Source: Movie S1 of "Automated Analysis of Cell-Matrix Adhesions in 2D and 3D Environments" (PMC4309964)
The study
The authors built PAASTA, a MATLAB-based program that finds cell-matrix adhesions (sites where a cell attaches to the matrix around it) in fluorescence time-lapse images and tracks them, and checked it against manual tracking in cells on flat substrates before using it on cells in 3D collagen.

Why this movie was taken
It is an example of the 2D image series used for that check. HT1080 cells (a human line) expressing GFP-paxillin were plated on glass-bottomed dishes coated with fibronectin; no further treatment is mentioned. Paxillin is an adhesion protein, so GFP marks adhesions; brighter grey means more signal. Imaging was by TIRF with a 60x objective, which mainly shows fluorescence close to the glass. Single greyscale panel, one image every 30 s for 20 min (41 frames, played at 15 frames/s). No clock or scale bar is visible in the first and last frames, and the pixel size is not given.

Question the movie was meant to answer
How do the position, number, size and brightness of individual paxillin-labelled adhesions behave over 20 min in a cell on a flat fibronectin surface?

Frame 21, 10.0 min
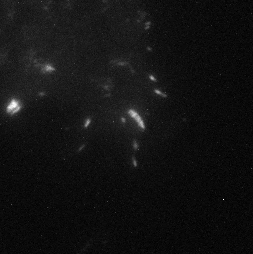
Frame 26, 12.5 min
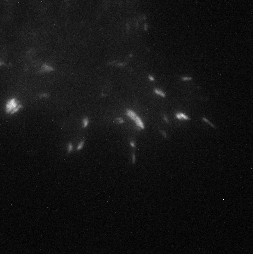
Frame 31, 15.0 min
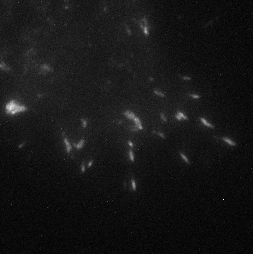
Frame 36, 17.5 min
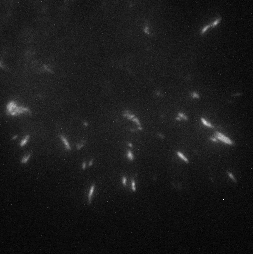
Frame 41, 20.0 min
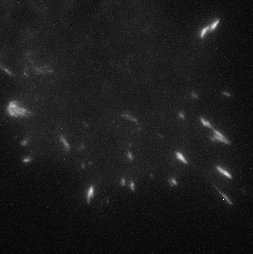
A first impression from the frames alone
One adhesion swings its axis while its outer end stays roughly in place. At 10.5-11 min this paxillin contact slants the same way as its partner. By 12.5 min it is nearly parallel to the advance direction, and from about 14 min it slants the opposite way and lengthens at its inner end. The partner keeps its slant and fades. The notes record only lengthening toward the cell body. Adhesions usually elongate along the actin bundle that loads them, so the bundle may have swung or been exchanged under a living adhesion. The survivor would then be the contact that followed the new pull direction. Alternatively, paxillin was lost on one side and added on the other, or a second contact formed against the first.

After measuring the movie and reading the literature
A cell's foothold turns while its tip stays
A small adhesion at the front of a crawling human cell turned its long axis by about 75 degrees in under eight minutes while its outer tip stayed within about 4 pixels; new material was added on one side of its inner end, the cause was not tested, and a published study has already shown adhesions turning as the actin bundles attached to them change.

What is not tested comes first: this movie shows paxillin only. Whether an actin bundle swung, or the pull turned before the adhesion, needs actin and force imaging and cannot be decided here.

Cells hold the surface through adhesions that usually stretch along the actin bundle pulling on them. In one HT1080 cell, one young adhesion changed its slant while its outer end stayed nearly still. Frame-by-frame fits put its axis at 44±3 degrees at 10.5 min, 82-85 near 12 min, 110±1 at 14 min and 120 at 17.5 min. The outer end moved at most about 4.4 pixels, the inner end about 18, and the length doubled. Noise is 1-3 degrees; a fixed camera pixel stays put and the partner 10 pixels away does not make the turn, though it tilts and fades later.

The pixels show how. New paxillin appears on the inner left side between 12.5 and 14 min (29 to 113 grey levels) while the old core stays bright, then declines. The old upper-right corner dips, recovers and fades later, so the turn is mainly addition, not a matched loss and gain, and not a swivelling plaque. A second contact growing against the first remains possible: that model fits slightly better in 6 of 15 frames and the single patch in 9 of 15.

Of six adhesions fitted by hand, three turned by 50 degrees or more: this one, the spot behind it, and one in the U2OS movie. The U2OS outer end moved about 4 pixels from frame 9, or about 9 from its first faint appearance. None of six tracks in the short 3D movie turned by more than 30 degrees. Most tracked adhesions turn little; the median in the two flat movies is 16-17 degrees.

One hint on cause: the large left plaque sprouted a spike toward this adhesion during its second step. But half of the turn came before the spike, and this is one coincidence. The idea that the survivor is the contact following the new pull came out against in the one neighbour tested, which turned the same way and faded.

The source paper measures intensity, size and lifetime; nothing seen in its text, supplement text or Figs 2-5 reports direction. Figs 1 and 6 were not opened. The biology is in print: Tojkander et al. 2015 report that adhesions at arc ends 'turned and aligned along the direction of arc' while enlarging. What remains is one measured example in another cell line, so interest is low.

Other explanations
A. Second contact growing against the first, which fades. Not excluded, 0.4. Fixed early plus late shapes (10 parameters) fit slightly better in 6 of 15 frames (f25, f29, f33-36), one turning Gaussian (9 parameters) in 9 of 15; differences are small (4.88 v 4.64 at f24; 7.44 v 7.80 at f29; 7.09 v 7.54 at f34). FOR: frames 27-28 look two-lobed, and the new site jumps 29 to 113 in 1.5 min. AGAINST: no gap or separately born spot at 30 s. At this resolution it is hard to tell from one-sided addition to one contact.
B. Rigid pivoting of a finished plaque, 0.04. AGAINST: old core stays bright to f29 while new signal appears beside it and length doubles.
C. Artefact, under 0.03. AGAINST: hot pixels removed, sampled fixed pixel still, nearby partner does not turn with it, errors 1-3 deg.
D. Drag by flow with no change of bundle, 0.05. The centre moves about 7 px left and 7 px inward, mostly growth.
Survivor claim ('the survivor is the contact that followed the new pull'): came out AGAINST in 1 of 1 neighbour that turned the same way. The upper spot went from 50 to 102 deg (f16-33) and faded, flux 4475 to 1170.

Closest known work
PMC4714978 (Tojkander 2015 eLife; opened; text and legend read, figure not viewed): nearest. In U2OS cells, focal adhesions linked to arc ends 'turned and aligned along the direction of arc' and enlarged, shown with GFP-paxillin and mCherry-actin; central ones did not. Same: paxillin, turning with enlargement in an unstretched cell. Left as new here: 1 HT1080 example with frame-by-frame angles, a near-fixed outer end and one-sided addition; no cause shown.
PMC3810461 (opened): adhesions reorient during maturation under cyclic stretch; imposed, not spontaneous.
PMC6123675 (opened): theory of orientation under stretch by stabilising bonds along the tensile axis.
PMC6639384 (opened): paxillin exchange in adhesions pointing at or parallel to the edge; orientation is a static class in the passages read.
PMC8007706 (opened): sliding of beta3 adhesions; nothing on turning in passages read.
PMC3136503 (opened): adhesion tracking; no match for orientation, rotation or angle.
PMC2827253 (alpha-actinin templating, from memory): not available, untested.

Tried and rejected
Two-contact against single-patch fit: undecided, 6 of 15 v 9 of 15 frames (in that table the single-fit angles at f22 and f24, 132 and 174, are short-axis labels, equal to 42 and 84 deg). A check failed (array size) and a check failed (library version); both were rerun.
Automatic tracking: 11 of 34 tracks in S1, 9 of 32 in S2 and 0 of 6 in S3 turned >30 deg. Only an upper guide: nearly round, merging and branching objects are included, and this adhesion reads only 86 to 120 deg there because it is detected from f23 and the ends are median-smoothed. Median turn is 16-17 deg in both 2D movies, so most adhesions turn little.
Next forward pair (83,168) and (90,164): 101 to about 75-86 deg, and about 60-70 deg throughout; no comparable swing.
Cell-edge contour for an edge bundle: too blurred.
Survival by following the pull: contradicted by 1 of 1 turning neighbour.
Outer end of the upper spot, by arithmetic from a check: about (85.6,127.8) at f16 and (85.3,127.0) at f33, so also nearly fixed, but that spot shrank instead of lengthening.

